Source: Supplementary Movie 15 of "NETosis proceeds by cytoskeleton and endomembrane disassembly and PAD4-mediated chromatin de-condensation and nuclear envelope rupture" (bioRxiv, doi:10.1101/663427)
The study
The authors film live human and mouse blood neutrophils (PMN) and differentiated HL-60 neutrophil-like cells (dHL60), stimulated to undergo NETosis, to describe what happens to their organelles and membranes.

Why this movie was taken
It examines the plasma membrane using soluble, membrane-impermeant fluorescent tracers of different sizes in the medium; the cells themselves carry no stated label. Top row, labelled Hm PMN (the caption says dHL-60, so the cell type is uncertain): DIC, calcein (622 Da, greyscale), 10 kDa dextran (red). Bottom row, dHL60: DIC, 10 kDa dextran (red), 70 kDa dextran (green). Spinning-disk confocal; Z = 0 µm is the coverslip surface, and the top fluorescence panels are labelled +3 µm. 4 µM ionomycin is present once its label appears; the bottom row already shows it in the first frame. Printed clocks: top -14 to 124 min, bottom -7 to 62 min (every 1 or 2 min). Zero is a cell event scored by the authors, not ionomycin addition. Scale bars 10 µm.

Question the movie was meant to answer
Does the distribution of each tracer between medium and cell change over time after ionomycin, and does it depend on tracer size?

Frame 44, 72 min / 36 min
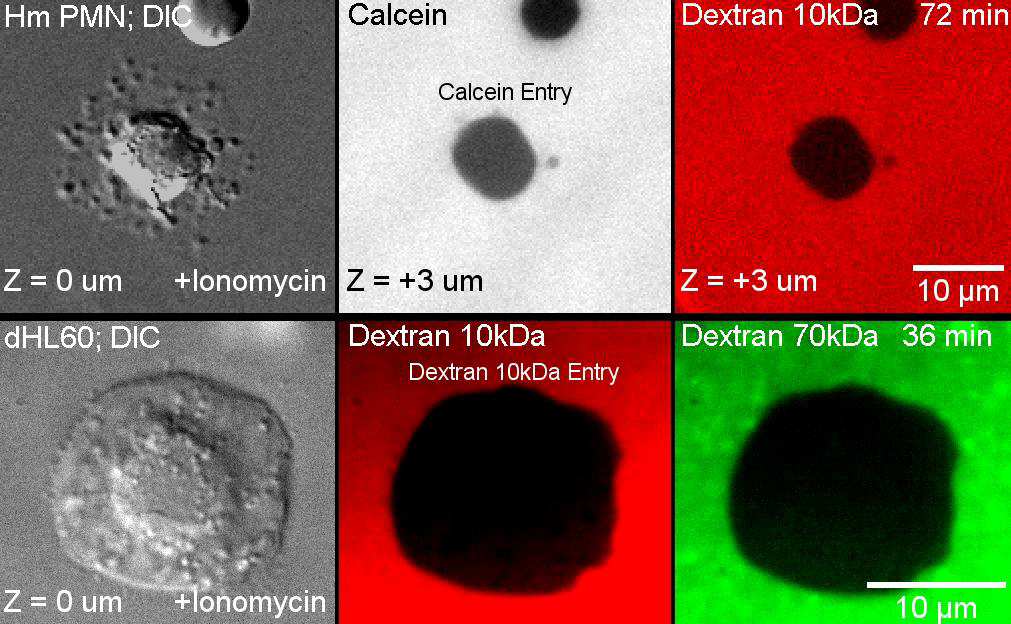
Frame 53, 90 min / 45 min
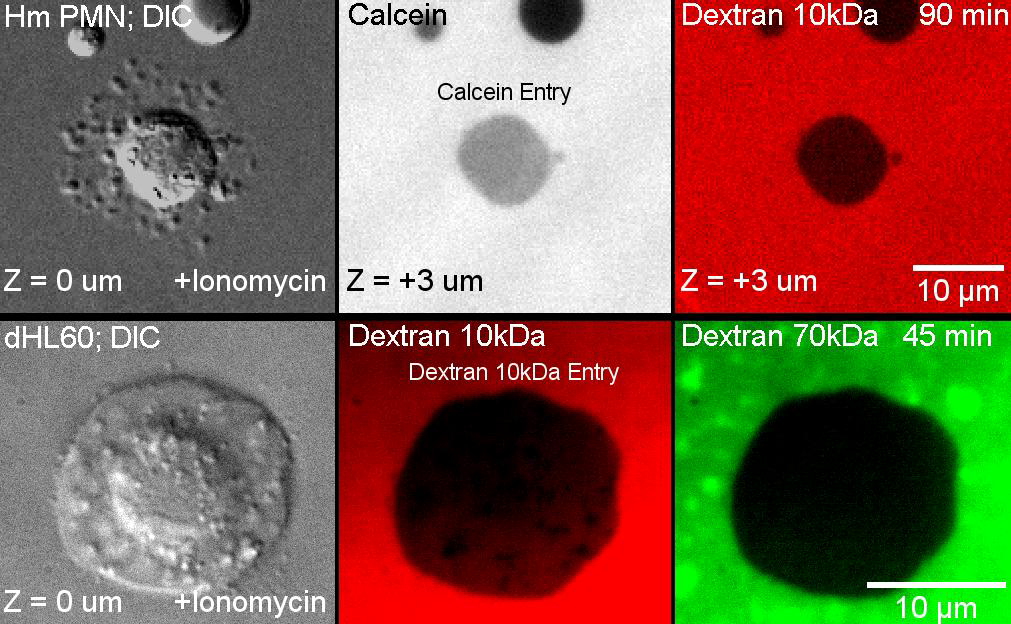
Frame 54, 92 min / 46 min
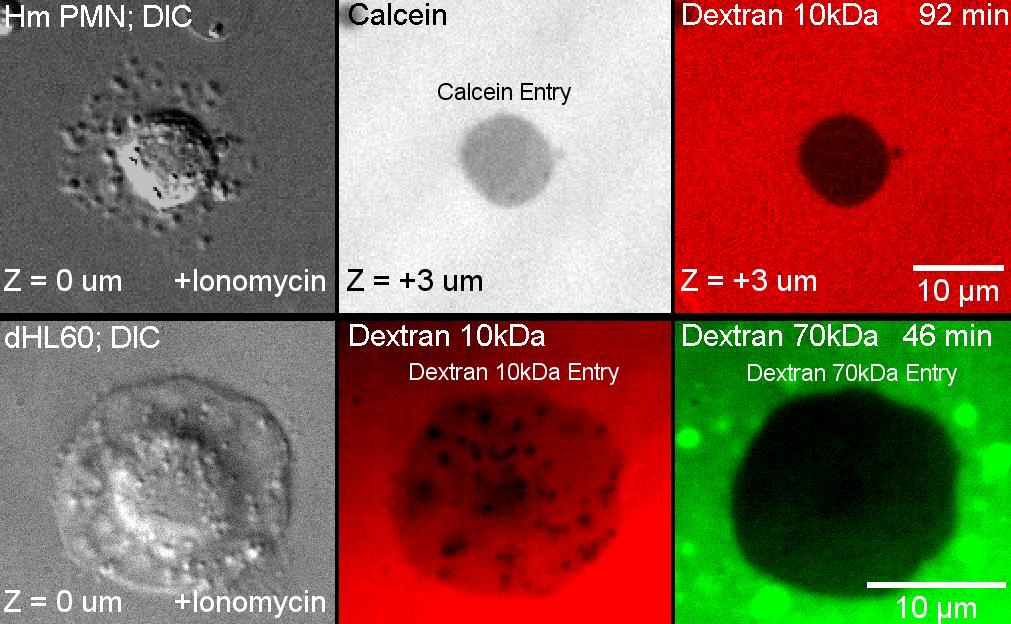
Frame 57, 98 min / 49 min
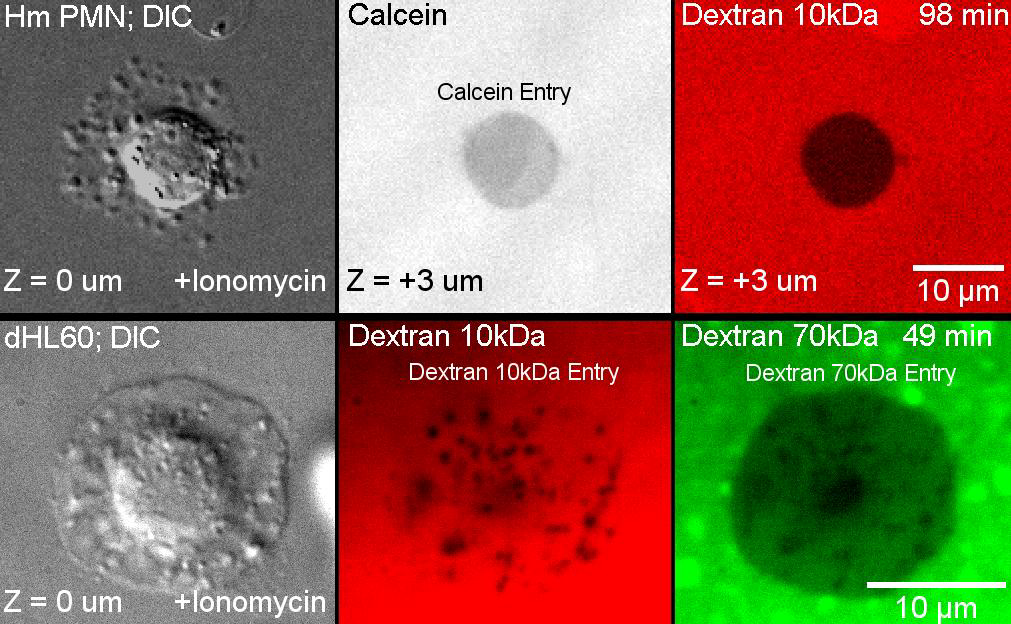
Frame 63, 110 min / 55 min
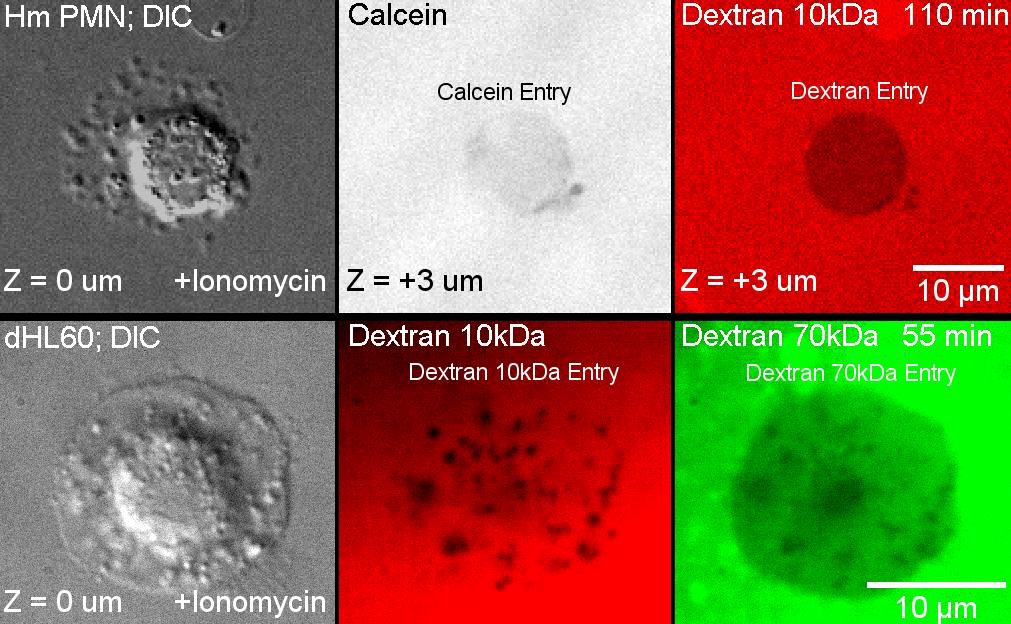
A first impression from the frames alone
The plasma membrane passes calcein for about half an hour before clear 10 kDa dextran entry. Frames: calcein lightens the interior from about 70-72 min and climbs steadily, while 10 kDa dextran remains largely excluded until it rises visibly at about 104-110 min. Established knowledge: free-diffusion differences between these tracers are far too small for this lag. Inference: openings begin narrow or sparse, then widen or multiply. This is unlike one sudden tear and raises the question of what sets the size cut-off over time.

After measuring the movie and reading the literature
Dying neutrophil membrane leaks small dye faster first
In one dying neutrophil a small dye and a 16-fold heavier sugar begin to leak in within minutes of each other, the sugar about four to seven times more slowly, until the membrane largely stops discriminating half an hour later; the paper already plots both traces and reports the order of entry.

A neutrophil expelling its DNA must first lose the barrier between itself and the medium. This movie asks whether that barrier fails in one tear or by degrees. One cell carries both calcein and 10 kDa dextran, so everything here concerns n = 1. No single-dye control, dye swap or inhibitor exists, so cross-talk is only tested indirectly and the molecular cause not at all.

The first reader saw calcein enter for half an hour before dextran. The difference is real, but is one of rate rather than of start. Scaled between its own baseline and medium, calcein rises at 70 min and dextran at 74, or 74-76 min in 18 of 18 ways of measuring it. Half-filling comes at 90 and 108 min. By 104 min dextran was already a third of the way in. Medium levels were steady and an intact neighbour showed no dextran rise.

For thirty minutes dextran enters about four to seven times more slowly while both rates climb. At 102-108 min the ratio falls to 1.1-1.8, as the swollen cell nears rupture. The natural reading is that openings multiply, then a larger breach follows. I first took the early ratio to be constant, but it is lower after 86 min than before in 18 of 18 settings, so some widening probably occurs throughout. That is close to the reader's 'narrow or sparse, then widen or multiply'. The reader's dismissal of free diffusion is too strong: assumed molecular radii already predict a 2.6-3.5-fold difference, leaving about 1.5- to 2-fold to hindrance.

The main threat is calcein light leaking into the dextran channel. Pure leakage fits nearly as well up to 90 min but clearly worse to 100 min, and the predicted spatial correlation is absent. The dyes were excited at different wavelengths. If leakage dominates, dextran onset could be near 90 min. Late dextran may also be inflated by binding, since it ends brighter than the medium.

Movie 14 has one tracer per cell and cannot test the lag. Its one dextran cell does show a slow rise and then a single-frame jump.

The finding is the authors' own. They state that calcein entered before 10 kDa dextran, and Figure 4I and J show this cell and both traces, including the early dextran creep and the bend at 102 min. They scored entry by eye, which explains why the movie labels dextran entry so late. Figure 4H gives the order in many dHL60 cells. Gradual size-dependent influx is also known for gasdermin E in another cell death. What remains is a rate ratio in one cell, worth repeating but not a new result.

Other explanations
1. Calcein cross-talk creates the early dextran rise (about 12%). For: up to 90 min a pure cross-talk fit is nearly as good (rmse 0.0045 vs 0.0038). Against: worse to 100 min (0.0161 vs 0.0045, flat baseline; 0.0197 vs 0.0085, sloping); pixel slope of dextran on calcein -0.059 ± 0.046 against about 0.17 needed, though compression weakens this test; the dyes were excited separately at 488 and 561 nm and dextran was at 1 mg/mL against 20 µM calcein. If true, dextran onset could be near 90 min. Small cross-talk plus slow widening is not excluded.
2. Openings first exclude dextran, then widen steadily (about 10%). For: ratio drifts down before 102 min. Against: dextran rises at 74-76 min in 18 of 18 settings.
3. Fixed opening with only a detection delay (under 5%). Against: rates rise and the ratio collapses.
4. Haze or focus (about 3%). Swelling should darken the interior; it brightens.
5. Dextran binding: likely adds to the signal after 114 min, when the interior exceeds medium, and perhaps earlier. Fig. 4I marks DNA release to the cytosol at 84 min, so internal composition changes during the measurement.

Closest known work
Nearest: the source preprint 10.1101/663427 (opened), same cell and same order of entry. Left over: only the rate ratio over time in one cell.
PMC8720079 (opened in passages): gasdermin E in secondary necrosis; gradual, size-dependent dextran influx before lysis. Same: gradual size-selective permeabilisation, question of pore growth. Differs: fibroblast line, population flow cytometry, not two tracers in one neutrophil.
PMC6138659 (opened in passages): chromatin swelling ruptures the membrane in NETosis; no tracer-size result in the passages returned.
PMC10657445 (opened, no match for dextran): NINJ1 activated by swelling, from its abstract; a lead only.
PMC7502743 (opened, no match for permeability).
PMC7132277, the journal version: tried, not available.
Abstract only: PMC8748731 (about 21 nm gasdermin D pores that open and close); PMC7200749 (N-GSDMD does not raise neutrophil plasma membrane permeability after NLRP3 activation), which speaks against assuming gasdermin D.

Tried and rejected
Dextran excluded until 104 min: rejected, 7-33% already in over 82-104 min. Strictly constant early selectivity (my first reading): withdrawn, since the ratio drops between windows in 18 of 18 settings. Saturation, medium bleaching, rescaling: rejected for the upper row. Cross-talk only: disfavoured, not excluded. Lower-row selectivity: not measured, since interior red is clipped at 0, red medium is near 250 and green gain drifts. Movie 14 calcein rates: not fitted, display rescaled and frozen at 64 min.

